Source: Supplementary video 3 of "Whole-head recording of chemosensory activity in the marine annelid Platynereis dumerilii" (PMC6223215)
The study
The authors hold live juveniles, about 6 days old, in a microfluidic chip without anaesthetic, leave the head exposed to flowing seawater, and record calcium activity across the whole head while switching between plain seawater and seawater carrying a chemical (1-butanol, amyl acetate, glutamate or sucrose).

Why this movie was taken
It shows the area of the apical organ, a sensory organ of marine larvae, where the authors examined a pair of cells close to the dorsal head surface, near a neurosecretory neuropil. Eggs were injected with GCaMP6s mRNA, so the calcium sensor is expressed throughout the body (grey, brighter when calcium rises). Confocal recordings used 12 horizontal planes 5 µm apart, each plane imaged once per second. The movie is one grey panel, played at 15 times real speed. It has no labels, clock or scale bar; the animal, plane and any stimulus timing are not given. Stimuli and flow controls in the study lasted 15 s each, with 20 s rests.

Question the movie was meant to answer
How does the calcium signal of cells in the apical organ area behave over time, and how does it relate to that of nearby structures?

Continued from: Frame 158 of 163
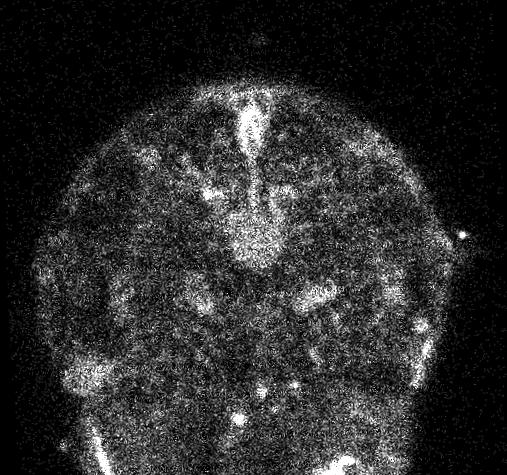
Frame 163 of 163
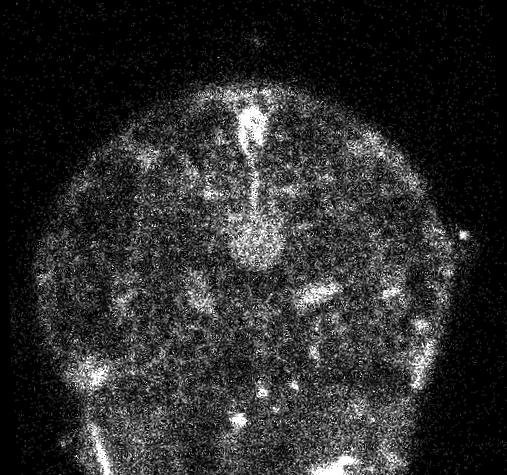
The apical pair completes its return to rest. The hooked inner neurite on one side is still discernible at frame 160 but lost by 161, while the short neurite opposite dims more slowly, with a weak flicker at 160 to 161, and is only a faint spot by 163. Such slow fading in place fits calcium being cleared after firing has largely stopped. The midline body is already at its floor and hardly changes, keeping its outline. Its resting signal is thus higher than that of the somata, as expected if it is a neuropil densely packed with sensor-filled neurites.

The anterior cluster stays bright and mostly filled through 163, with only a small dim core, and the flank line behind the head stays bright too. Their continued agreement while the pair falls silent again points to focus as the main cause.

Across the recording, the pair and the body therefore share recurrent bouts, with and without a sucrose label, that the cluster and the small midline cell do not consistently follow. The body also brightened alone at times, so it probably holds more than the pair's own neurites. Whether an intrinsic oscillator or flow switching sets the timing remains open.

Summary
The apical organ area contains a bilateral pair of cells whose inner neurites join a midline body, probably the neurosecretory neuropil; their outer processes run outward and forward. When the cells are excited, calcium enters and GCaMP6s brightens; as firing stops and calcium is cleared, it fades. The frame rate is about one per second, since each 15 s sucrose label spans 16 frames. Pair and body rose weakly at 6–10 s, the two cells fired one after the other at 16–22 s, and a joint surge at 28–32 s began before the first label. Major bouts followed from 37 s (plateau about 14 s, partial second rise at 61–68 s), 75–92 s, 111–126 s and 144–158 s. Rises took roughly 2–6 s; declines began slowly and then steepened, with the body usually falling before the somata. Between bouts the somata returned close to baseline (about 96–110 s and 132–143 s), while the body kept a moderate resting signal and twice brightened alone. A small midline cell behind the body flashed with no fixed relation to the pair. The anterior cluster changed mainly with focus. In younger larvae most neurons of this region are peptide-vesicle-filled sensory cells with few synapses (PMC5747525), so such bouts could drive pulsed secretion, but release was not imaged.

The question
The movie answers this partly. The pair shows recurrent, reversible calcium bouts, and the midline body largely rises and falls with it, as frames 38, 75–85, 111–116 and 144–158 show. The two cells are closely matched, though one can lead by 1–3 s. The fixed position of surrounding structures makes movement an unlikely cause. The anterior cluster instead follows a line on the flank and a speck outside the head, which points to focus. Coupling, shared drive or the pair's own neurites filling the body could all explain the match; the body rose before the somata at 74 s but with them at 37, 111 and 144 s, so one plane at about 1 s per frame sets no general firing order. Sucrose is not needed: activity precedes the first label, bouts occur without it (75–92, 144–158), and in the second trial the bout starts 8–9 s after the label, whereas head cells in the study's other recordings respond about 2 s after the 1-butanol label. An effect of sucrose or flow switching on timing remains possible.

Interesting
1. Major bouts begin 33–38 s apart (near frames 37, 75, 111 and 144), with weaker events near 8, 20, 31 and 61–68. The sucrose labels began 70 s apart, two 35 s flow cycles. If unlabelled controls filled the other cycles, each major bout began about 5–9 s after a switch. Entrainment by flow is therefore a serious alternative to a slow oscillator. An intrinsic rhythm is also plausible: in 2-day larvae the peptide D-achatin makes interneurons of this system fire rhythmically (PMC5747525). Four bouts cannot decide. Recording under constant flow, then changing the switching period, would separate them.

2. The midline body brightens without the pair at 130–131 and 136–137, to more than half of its bout gain, and jumps one frame before the somata at 74. Other neurons' neurites may contribute, or calcium may rise only in the pair's endings. Its moderate signal between bouts is a higher resting level and not slow clearance, because its gain is lost before that of the somata. Sensor restricted to the pair, with a second cell-filling marker for normalisation, would test this.

3. The small midline cell flares near 6, 37, 73, 76, 82, 112 and 129–131, before, during and after pair activity, so it does not track the pair. Its flares at 73 and 129 each came one frame before the body brightened in excess of the pair, and the two tend to vary together across the recording. It may share an input with part of the neuropil, though this rests on few events. Faster, longer imaging with laser ablation of this cell would test any influence; electron microscopy could look for synapses.

